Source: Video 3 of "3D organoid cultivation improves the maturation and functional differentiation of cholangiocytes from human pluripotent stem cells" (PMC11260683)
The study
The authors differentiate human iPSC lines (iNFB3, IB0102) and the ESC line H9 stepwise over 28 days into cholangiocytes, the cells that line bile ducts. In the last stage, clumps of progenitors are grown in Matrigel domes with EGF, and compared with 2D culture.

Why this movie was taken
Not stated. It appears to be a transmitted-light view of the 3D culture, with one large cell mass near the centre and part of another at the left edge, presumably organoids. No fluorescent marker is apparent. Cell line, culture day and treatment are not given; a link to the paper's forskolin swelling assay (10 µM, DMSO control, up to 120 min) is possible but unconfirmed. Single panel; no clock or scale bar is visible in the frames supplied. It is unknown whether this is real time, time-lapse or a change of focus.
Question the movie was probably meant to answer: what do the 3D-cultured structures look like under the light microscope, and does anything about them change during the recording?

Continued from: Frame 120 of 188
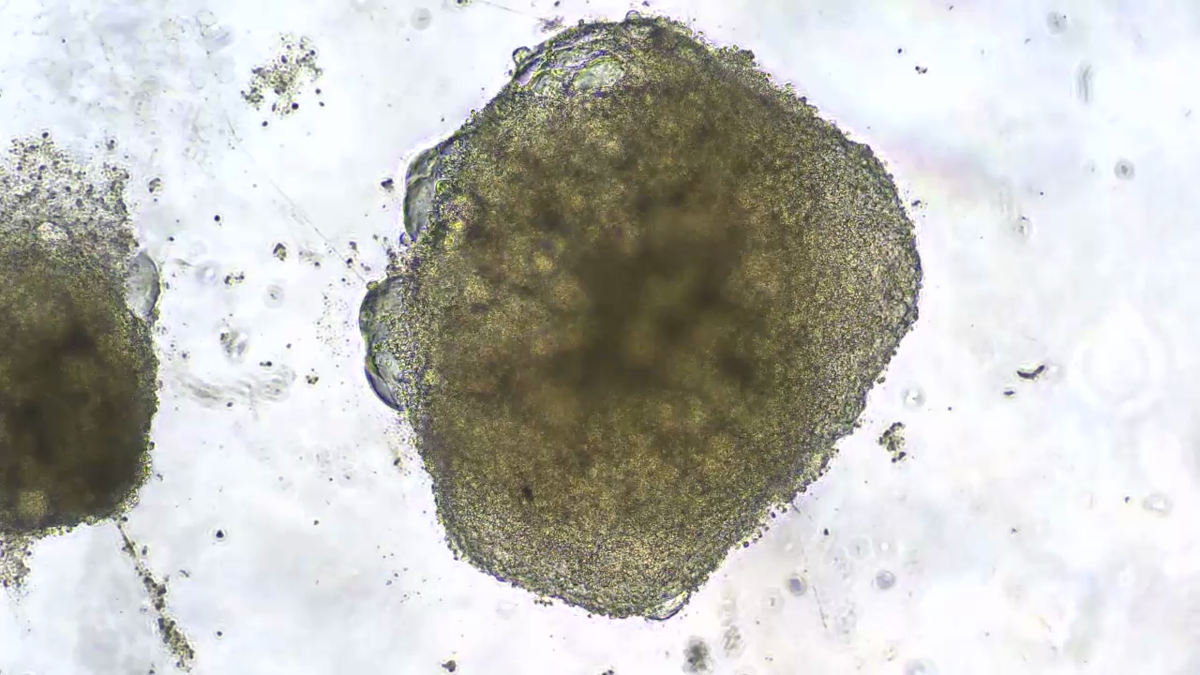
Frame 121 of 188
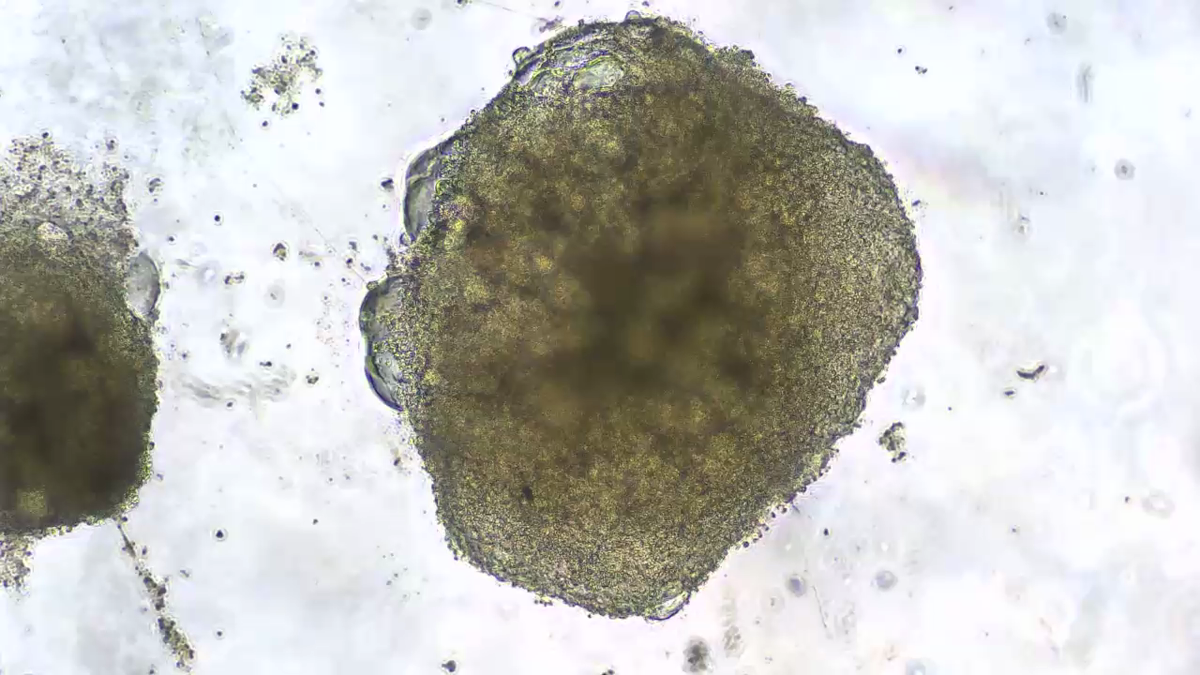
The organoid does nothing detectable over this single step: its margin, flank domes and upper pocket, like the neighbour's blister, keep their outlines, so no lumen has visibly filled or emptied. The dark core zones and the dark inclusion in the lower body stay put while fine shading is redrawn across the tissue, much as at frames 73 and 97, so video encoding or focus explains it better than cells dying or clearing.

The lower flank opposite the domes shows a different kind of edge. Rounded cells sit there singly, like beads on the surface, where the domes have a smooth, continuous contour. Cells that round up at a free surface are often weakly attached or dying, so this side may be shedding cells or may simply lack a sealed epithelial cover. None detaches here, and unlabelled light cannot show whether they are alive or joined by tight junctions.

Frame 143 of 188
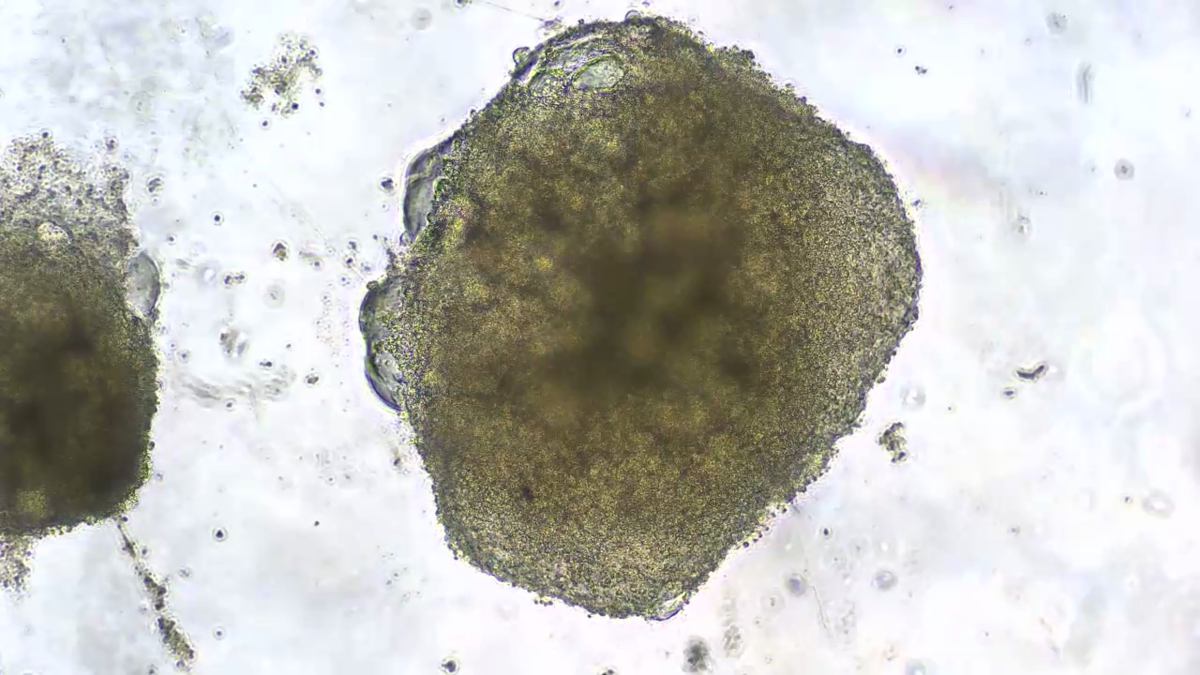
The organoid again holds its size: its margin, both flank domes and the neighbour's blister keep their outlines, so no lumen has detectably filled or emptied.

The scattered round cells soften together without moving: their dark centres become less dark, and a pale halo with a thin outer ring grows around each. A bent, elongated body beyond the opposite margin gains the same fringe. Such a shared, gradual change fits focus moving on past these cells. It also supports the earlier view that their darkening was optical, because dying cells would not be expected to change in step. It does not show that they are alive.

The upper pocket gains the clearest anatomy. A sharper rim outlines an oval compartment of unchanged size, with smaller clear spaces beside it separated by curved partitions. Like the flank domes, this region is probably a cluster of small cysts or a folded epithelial sheet at the organoid's edge, though no cell lining is resolved. The dark inclusion in the lower part of the organoid remains fixed.

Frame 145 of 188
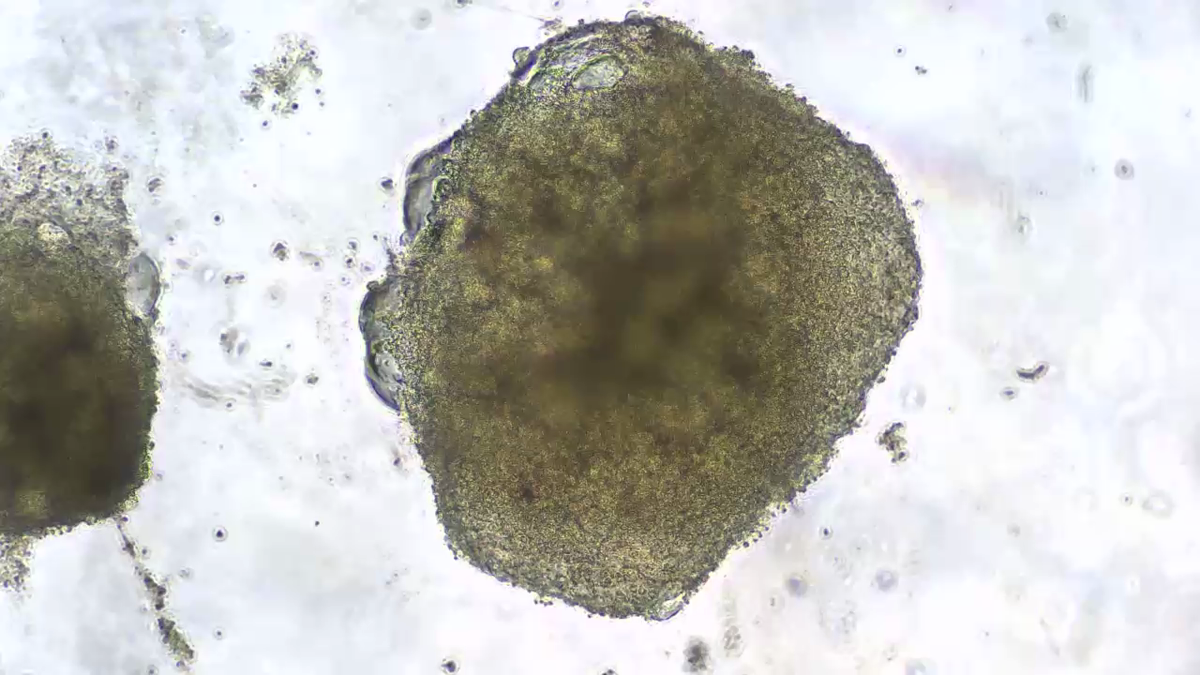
The organoid does nothing detectable over these two frames: its margin, flank domes and upper pocket, and the neighbour's blister, all keep their outlines, so no lumen has visibly filled or emptied. The core's fine mottling softens and is redrawn while its main dark zones stay put, the same pattern as at frames 73, 97 and 121, so video encoding or focus is again likelier than cells dying or clearing.

The upper flank dome holds steady enough to show where it meets the solid tissue. The angled line across its interior keeps its place, though part of it softens in the redrawing, and a few rounded bodies bulge from the dense tissue into the clear space. A fluid-filled cyst resting on a bed of cells would look like this, with the outer wall thin and the base cell-rich. The bodies could be rounded cells, small buds or secondary cysts, and unlabelled light cannot show whether their surface facing the space is a true apical membrane.

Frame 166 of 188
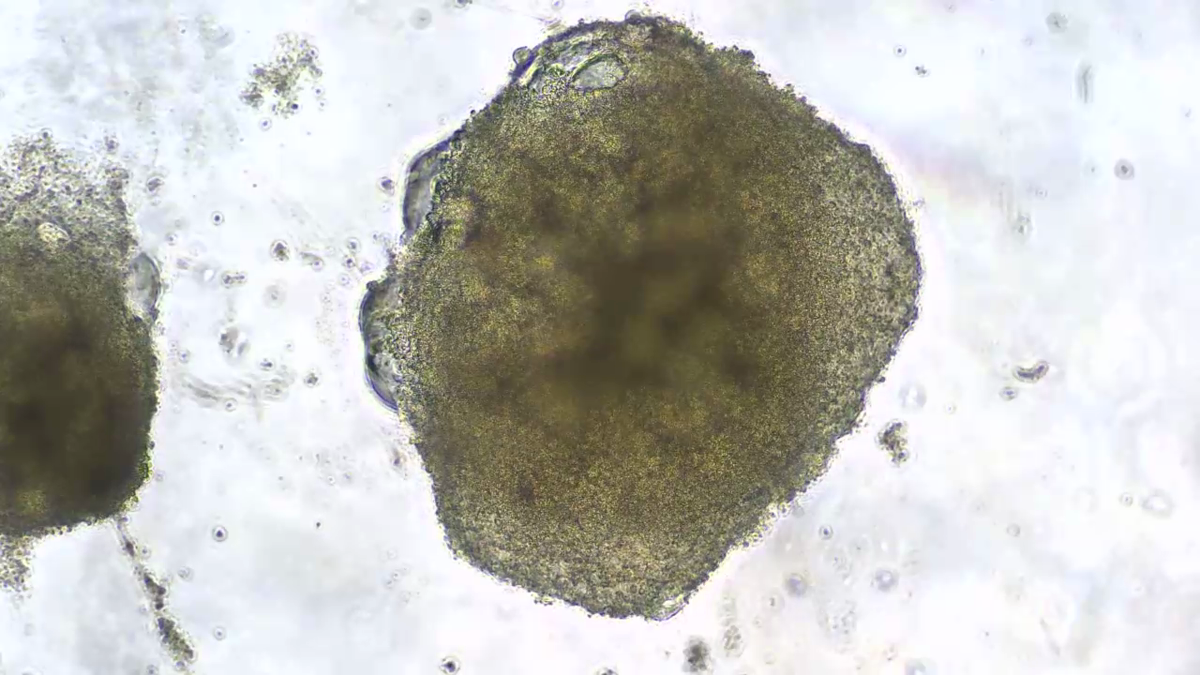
The organoid still shows no swelling, shrinkage or contraction: its margin, both flank domes, the upper pocket and the neighbour's blister keep their outlines, and the scattered cells hold position. What changes is sharpness. The angled partition in the upper flank dome blurs while the dome itself keeps its size, the scattered cells' halos widen, and the strand between the masses splits from one dark line into two faint edges. All of these fit focus moving on past them, so none shows a wall breaking down or a process being lost.

The cellular strand below the neighbouring mass stays in place. It is thin near the mass and thicker with clustered, rounded cells farther out, and the clusters do not shift; its far end reaches the edge of the view. I first took this shape to suggest outgrowth, but no outgrowth has been seen; cells that migrated earlier, or cells and debris caught along a matrix fibre or gel crease, would look the same.

A small clear pocket also sits at the central organoid's lower tip, so the obvious clear compartments lie mostly at its edge. Better-supplied outer cells might form cavities more readily, but the thick core could simply hide others.

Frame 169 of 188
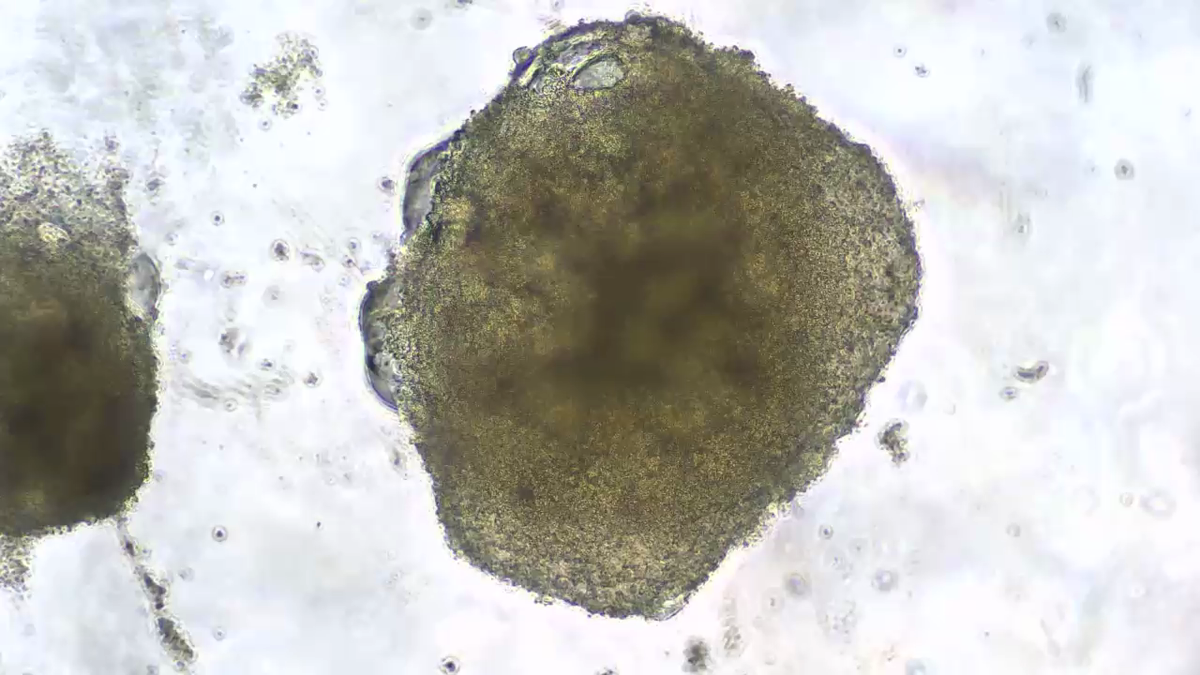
The organoid does nothing detectable over these three frames: its margin, both flank domes, the upper pocket and the neighbour's blister keep their outlines, so no lumen has visibly filled or emptied. Only the dense tissue's fine grain is redrawn, as in earlier short steps, which fits video encoding or focus better than cells dying or clearing.

The core's darkest zones persist through that redrawing, so their layout probably reflects real tissue. They form an irregular, branched patch with paler gaps rather than an even disc. In other large spheroids, cell death from poor oxygen supply often makes a roughly concentric core, so supply alone explains this pattern less well than I implied at frame 72. Uneven thickness, folds, or several progenitor clumps fused together could also produce it. Sections stained for dead cells and epithelial markers would be needed to decide.

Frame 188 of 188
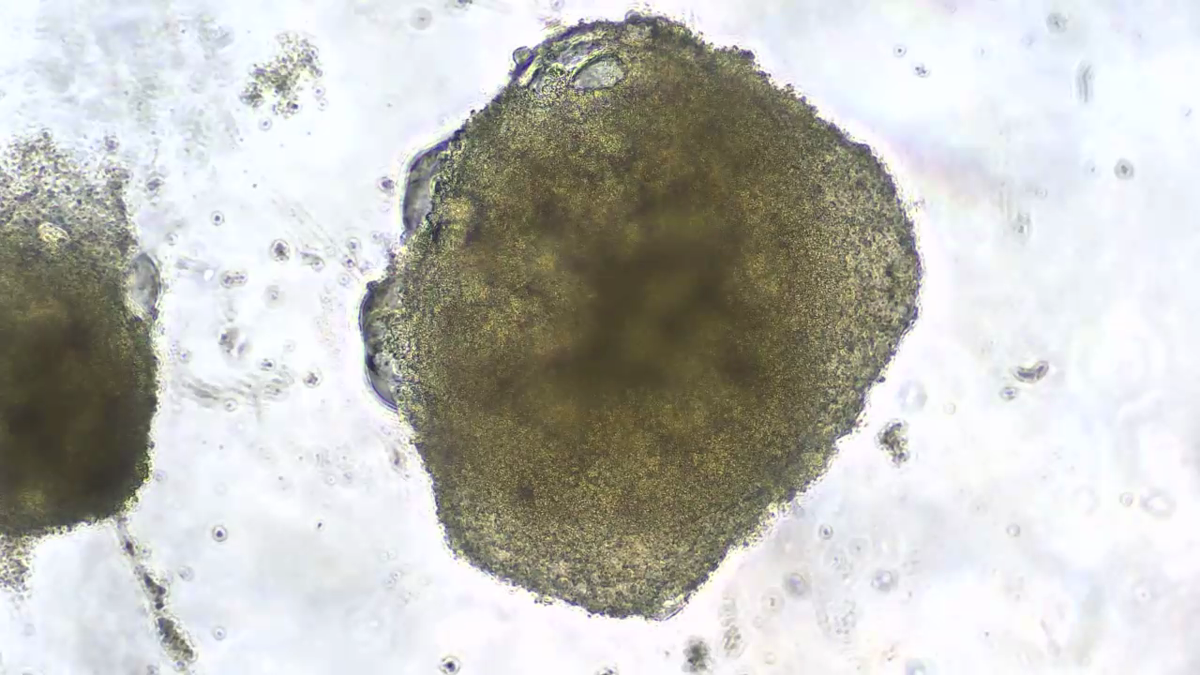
The organoid ends the clip as it began: its margin, flank domes and upper pocket, and the neighbour's blister, keep their size, so no secretion into a lumen, contraction or cell migration has been detected at any point. Even the sharpness of structures changes less over this stretch than in earlier ones, as if the focus movement were coming to rest. The dark core keeps the same branched layout with paler gaps, and that layout was already recognisable at frame 1, so it probably reflects lasting differences in tissue thickness or density rather than anything happening now.

The flank opposite the domes passes gradually from the opaque core to a translucent, cell-textured rim, with no sharp inner boundary. A single epithelial shell around one large lumen should show such a boundary, so this side is more probably solid tissue that thins outward.

Overall, the movie supports a dense aggregate with clear, probably cystic compartments near its edge. Without elapsed time, a known stimulus or markers, it cannot show whether these are functional bile-duct-like lumens.

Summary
Cholangiocytes line bile ducts as a polarised epithelium and modify bile by moving ions and water into a lumen. In this study, progenitor clumps mature in Matrigel, where the matrix can guide polarity and closed lumens could fill with fluid. The film shows a dense, many-layered organoid with an opaque core, translucent domes on one flank and clear pockets at its upper edge and lower tip; a neighbouring mass carries a similar blister. No elapsed time is known, so only frame numbers can be given. From frame 1 to 188, the outlines of the organoid, domes and neighbour stay essentially fixed and the scattered cells keep their places. What changes is which structures are sharp: round bodies appear over the dense tissue by frame 48 and are largely lost by 97, dome partitions sharpen by about 96 and later blur, and the pocket's rim sharpens by 143. Scattered cells go from bright to dark together, then soften inside pale, ringed halos. One slow movement of focus through static tissue explains this best; no swelling, migration or cell death was detected. Abrupt redrawing of fine shading every 24 frames (25, 49, 73 and so on) fits video encoding.

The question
The movie answers this partly. It shows clearly what the structures look like: compact aggregates, not single thin-walled cysts, with clear, probably cystic compartments near the edge. Frame 1 shows the overall form, frame 49 the round bodies and folded domes, frame 97 the granular outer tissue, and frame 143 the upper pocket. As for change, comparing frames 1 and 188 reveals no growth, swelling or collapse: the outline's radius changes by less than about 1%, as its dark rim thins with focus. Gallbladder organoids given forskolin grew about 10% in an hour [PMC9171199], and a change of that size would be visible here. This does not mean the tissue is inactive or failed to secrete, because neither the duration nor any stimulus is known. The paper's two companion films step through stained 3D structures with cells arranged around hollow spaces, so lumens do form in this work, but cholangiocyte identity, polarity and lumen function cannot be judged here without markers.

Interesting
First, the obvious clear compartments lie mostly at the organoid's edge, and the main domes share one flank, while the opposite margin is cell-textured and beaded. Local matrix contact or nutrient supply might favour lumen formation there, though the thick core could hide others. I am moderately sure of the pattern, not its cause. Cleared whole-mounts stained for ZO-1, CK19, CFTR and laminin would test it.

Second, a thin strand runs from the sparse cells above the neighbour to the notch between two domes. It is clear at frame 24, nearly lost around 48–60, back as a single dark line at 73–130, and split into two faint edges by 188, always on the same path. Focus passing through it explains this; nothing grew or retracted. It may be a cell process or a matrix fibre under tension. I am confident it exists, but not what it is. Actin, vimentin and collagen staining, or laser cutting to look for recoil, would help.

Third, the dark core and its branched layout persist at every focus. It may be poorly oxygenated, partly dead or simply thick; in tumour spheroids, falling nutrient levels at the centre can produce a dead core [PMC7455028]. I cannot choose. Sections with cleaved caspase-3 and a hypoxia probe would decide.

